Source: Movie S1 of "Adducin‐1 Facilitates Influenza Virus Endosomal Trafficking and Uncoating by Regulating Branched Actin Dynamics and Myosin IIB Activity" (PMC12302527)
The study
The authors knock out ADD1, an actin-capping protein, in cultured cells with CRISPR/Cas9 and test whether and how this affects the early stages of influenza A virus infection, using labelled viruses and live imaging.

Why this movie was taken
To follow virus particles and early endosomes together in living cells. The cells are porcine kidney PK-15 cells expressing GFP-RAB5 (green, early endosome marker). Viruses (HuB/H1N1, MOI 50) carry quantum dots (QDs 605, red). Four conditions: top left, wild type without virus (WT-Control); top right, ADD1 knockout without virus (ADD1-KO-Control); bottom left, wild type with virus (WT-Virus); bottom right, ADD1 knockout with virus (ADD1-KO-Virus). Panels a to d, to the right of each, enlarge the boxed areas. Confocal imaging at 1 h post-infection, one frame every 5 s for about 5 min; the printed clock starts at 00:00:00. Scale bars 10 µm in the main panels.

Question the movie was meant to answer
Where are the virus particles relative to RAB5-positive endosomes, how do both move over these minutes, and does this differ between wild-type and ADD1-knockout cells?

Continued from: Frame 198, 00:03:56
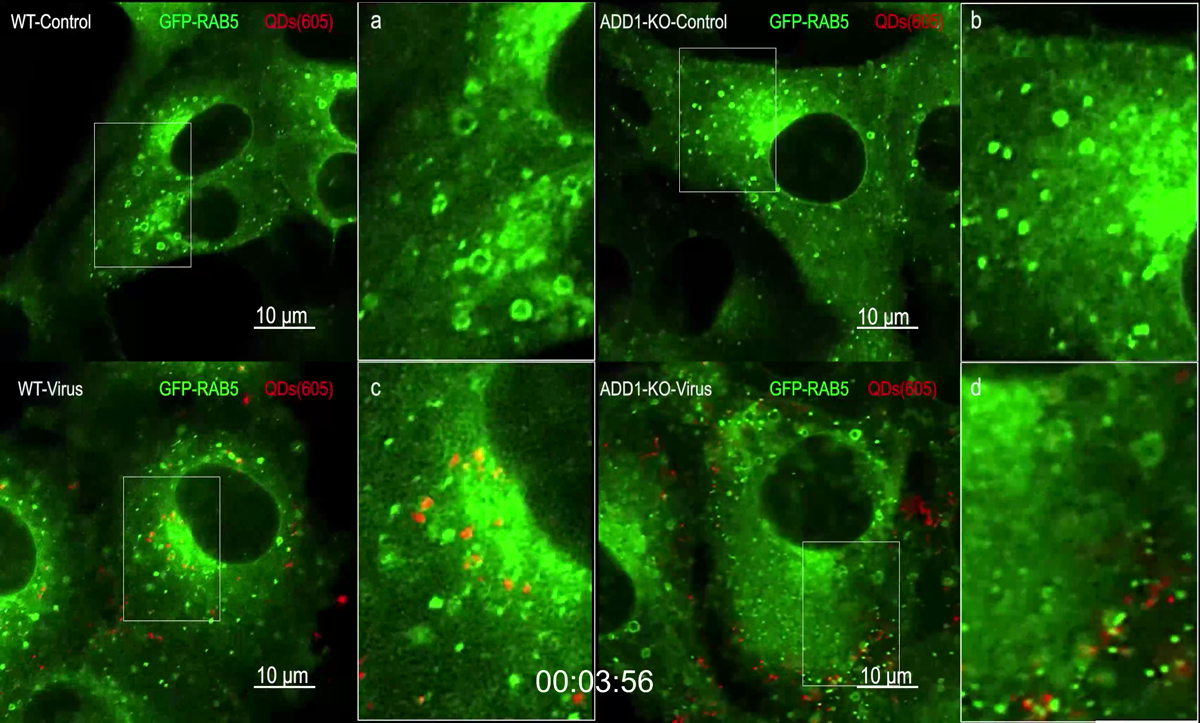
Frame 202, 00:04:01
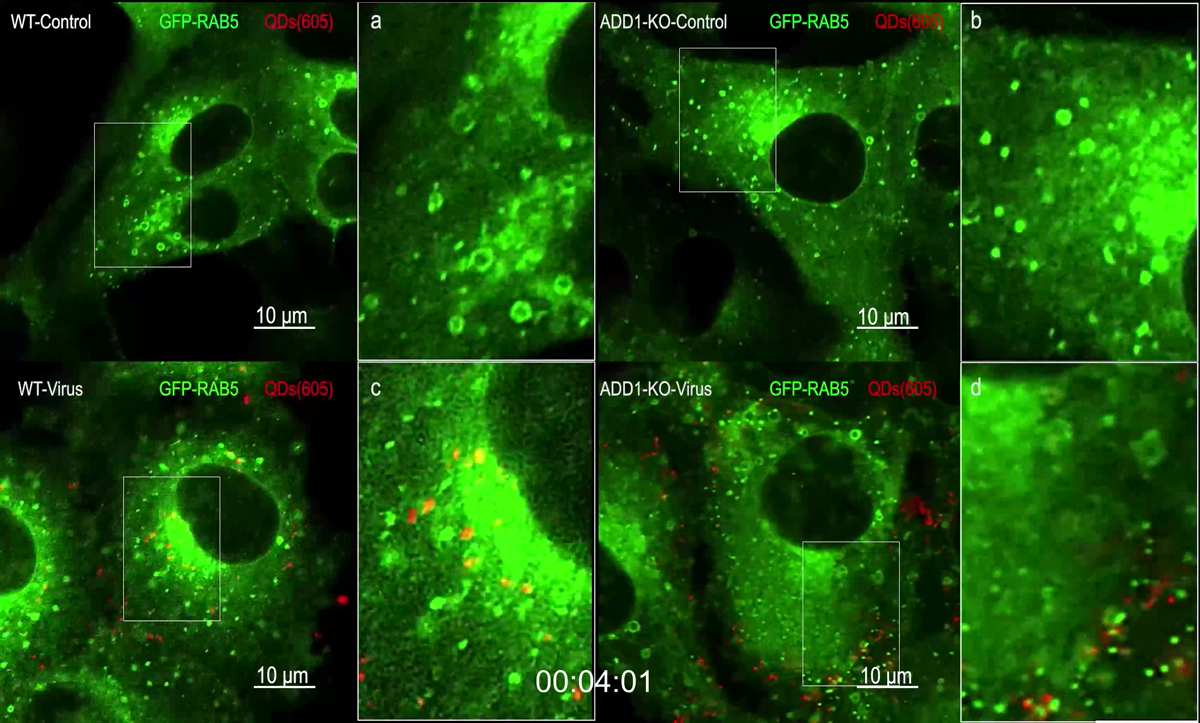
The infected wild-type cell keeps its two formerly clustered virus spots close together, about 1 to 1.5 µm apart, while the line between them swings round. Each shifts by only a few tenths of a micrometre, so this looks like local jostling of neighbouring carriers, perhaps tugged by motors. It does not show continued separation, so the case for active pulling apart at 3:56 is no stronger. The string keeps its order, and one spot within the RAB5 pool becomes harder to see as the pool brightens. That brightening extends across the cell in a single step, so focus or signal scaling explains it better than RAB5 recruitment or virion loss.

Uninfected wild-type rings also make small shifts. In the infected knockout cell, a RAB5 ring on the nuclear side of the virus band sharpens in place, supporting my defocus reading of its earlier softening. The band itself is unchanged, but five seconds says little about its transport.

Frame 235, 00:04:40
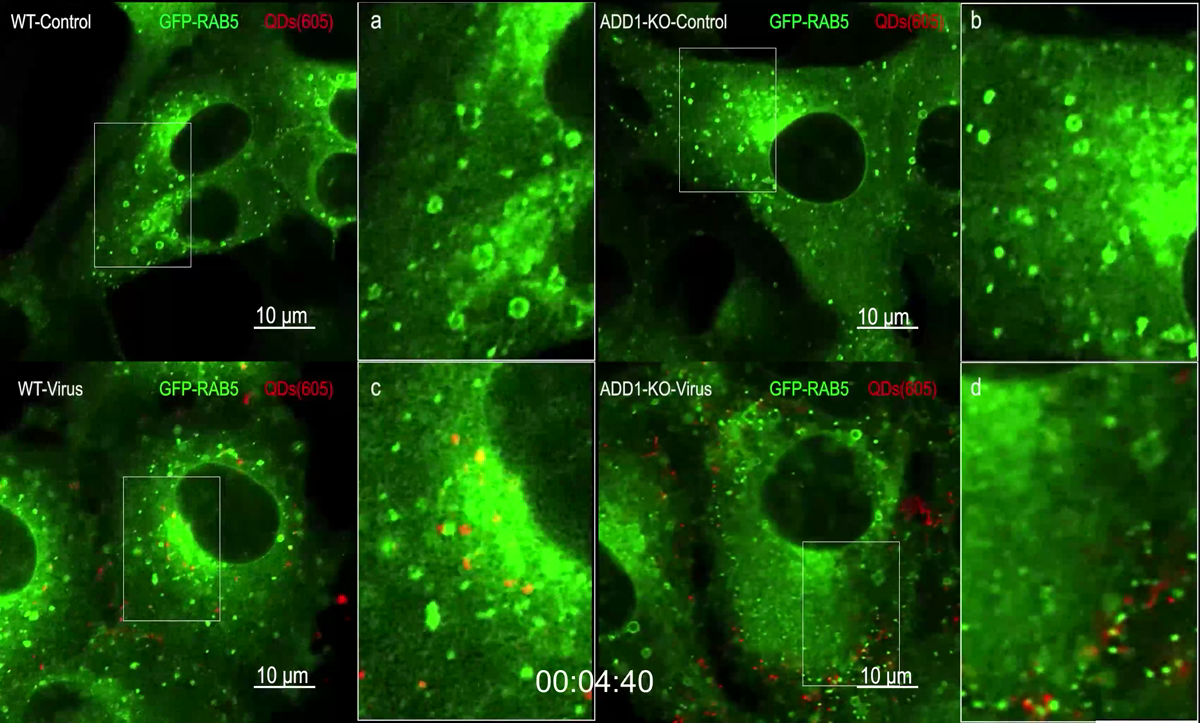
The infected wild-type cell makes its clearest inward virus movement so far and brings the virus to an early endosome. The inner of the two formerly clustered virus spots travels about 1.9 µm toward the RAB5-rich pool between 4:01 and 4:17, then stops at the edge of a RAB5 endosome already lying beside the upper mid-string carrier. Averaging about 0.12 µm/s, this is far slower than dynein-driven endosome bursts, which can reach several micrometres per second [PMC3167862], so brief motor pulls against tethering seem likely. The spot then stays at that endosome's rim through 4:40, which favours docking over chance passage, although one optical plane cannot show whether virus and RAB5 share a membrane. The outer spot disappears after 4:14; defocus or merger with its partner could explain that. At the string's upper end, another spot shifts about 1 µm away from the pool, so movement is not uniformly inward.

Farther out, two RAB5 endosomes without evident QD signal meet by 4:27 and look like one elongated body by 4:33, suggesting docking and possibly fusion.

In the infected knockout cell, the peripheral virus band keeps its layout with no comparable inward step, strengthening the contrast between these two cells.

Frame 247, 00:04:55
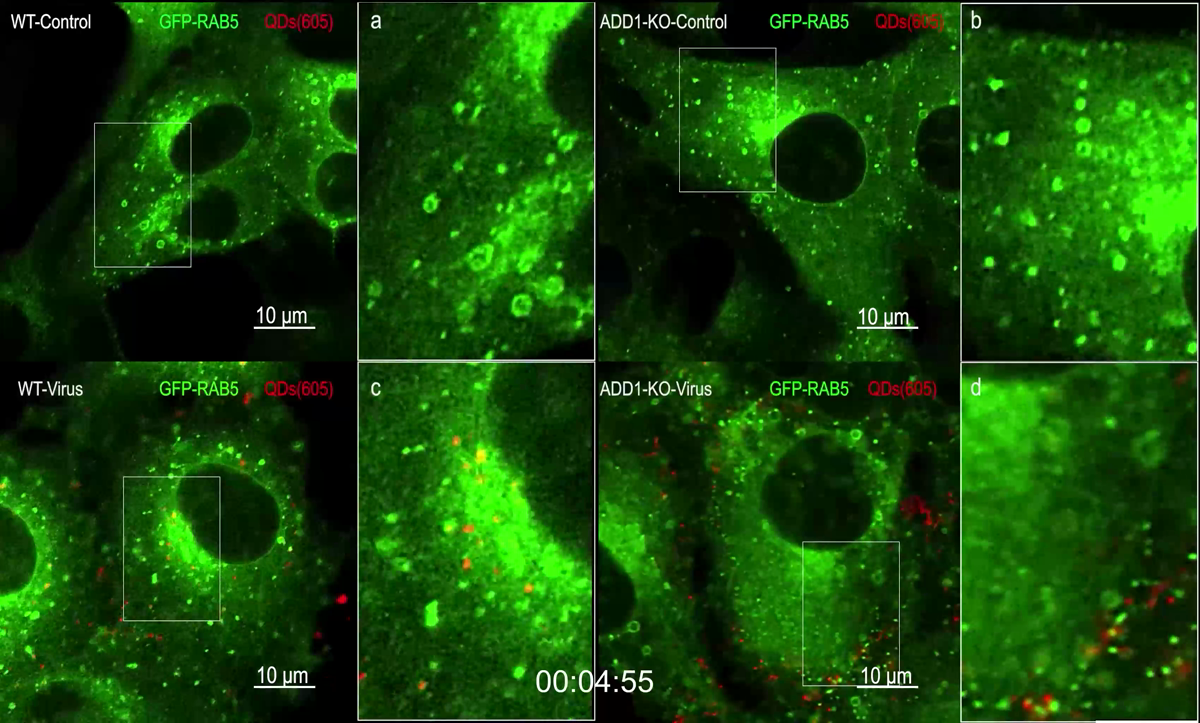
The infected wild-type cell now carries the arriving virus spot with an early endosome. Since 4:40 the spot has passed from the rim of the RAB5 endosome into overlap with it, RAB5 signal at the spot rising to the level of the ring itself, and the two lie together about 1.2 µm from the mid-string carrier instead of nearly 2 µm. Shared position and a shared shift of some 0.7 µm toward the pool make a joint carrier likely; fusion of a virus-bearing vesicle with this endosome, or tight tethering to it, would both fit. QD spots persist along the RAB5 pool.

The uninfected ADD1-knockout cell is repositioning its early endosomes. By about 4:50, four RAB5 endosomes form a straight row beside the dense pool, spaced 1.5 to 2 µm apart. Most members were already nearby, so small shifts plus one or more vesicles entering focus would produce it; a shared microtubule could align them, but none is labelled. One outer endosome moves about 1.7 µm toward the pool between about 4:40 and 4:50, while others barely move, which favours a short motor-driven pull over cell drift. ADD1 loss therefore still permits inward endosome movement.

The infected knockout cell's peripheral virus band again keeps its layout, and most of its RAB5 puncta are still where they began. Against the motile endosomes of the uninfected knockout cell, this points to local trapping of virus and endosomes at this periphery rather than a general transport arrest.

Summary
Influenza virions enter by endocytosis and reach RAB5-positive early endosomes, which motors typically carry toward the nucleus. At 0:00, one hour into infection, about half the distinct virus spots in the wild-type field already lay near the nucleus, the rest at cell margins; in the knockout cell nearly all were peripheral. Wild-type virus then shuffled along the RAB5-rich pool. Individual rings carried QD signal (0:00–1:00 and again near 1:45; 0:50–1:09; about 3:02), and one spot touched a carrier from about 2:08, then was back near its start by 2:22. A large QD cluster stayed put until about 3:37, then moved and resolved into two spots by 3:56; one travelled about 1.9 µm inward between 4:01 and 4:17, stopped at the rim of a RAB5 endosome and overlapped it by 4:50. In the infected knockout cell neither the virus band nor most RAB5 puncta within it moved to 4:55. Uninfected cells of both genotypes rearranged endosomes equally, including a knockout endosome moving about 1.7 µm poolward at 4:40–4:50. Many brightness and ring changes probably reflect focus.

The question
The movie answers partly. In the wild-type cell, virions lie within or beside the juxtanuclear RAB5 pool and on some rings (0:00, 1:48, 3:56), moving mostly by short local steps, with one slow inward shift onto an endosome (4:01–4:55). In the knockout cell they stay peripheral, some overlapping small RAB5 puncta; traceable spots of both kinds shift a median of about 0.1 µm in the first minute, against 0.5 to 0.6 µm for virus and endosomes in the wild-type inset (compare 0:00, 1:09, 4:55). Uninfected knockout endosomes are as mobile as wild-type ones, so ADD1 loss alone does not stop them. The contrast suggests impaired inward virus delivery, but the enlarged areas differ: juxtanuclear in wild type, peripheral in knockout. Virus at the wild-type margins also moves less than virus near that nucleus. One main cell per condition, a single plane and 5 s sampling cannot establish an ADD1 effect. The main wild-type inward delivery preceded recording, and internalisation was not tested.

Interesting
1. In the infected knockout cell, RAB5 puncta in the virus band are as immobile as the virus, while larger rings nearer the nucleus show no evident QD signal. Virus and nascent endosomes may be caged together in cortical actin, or this plane may graze the adherent surface, where both are held. Low to moderate confidence. Test with actin imaging, volumetric tracking at matched depth and distance from the nucleus in both genotypes, surface-virus quenching and ADD1 rescue.

2. A wild-type virus spot leaves a cluster without evident RAB5, reaches a RAB5 endosome at about 4:17, then overlaps it and moves with it by 4:50. It could be late entry into the early-endosome pathway, or tethering of two carriers. Moderate confidence in the association, low in fusion. Test with fast volumetric imaging, a membrane label and RAB5 or dynein inhibition.

3. The uninfected knockout cell forms a straight row of four RAB5 endosomes by 4:50. They could share a microtubule, or align by chance as vesicles enter focus. Low confidence. Test with live tubulin labelling, nocodazole and comparison of row frequency with randomised endosome positions in many cells of both genotypes.

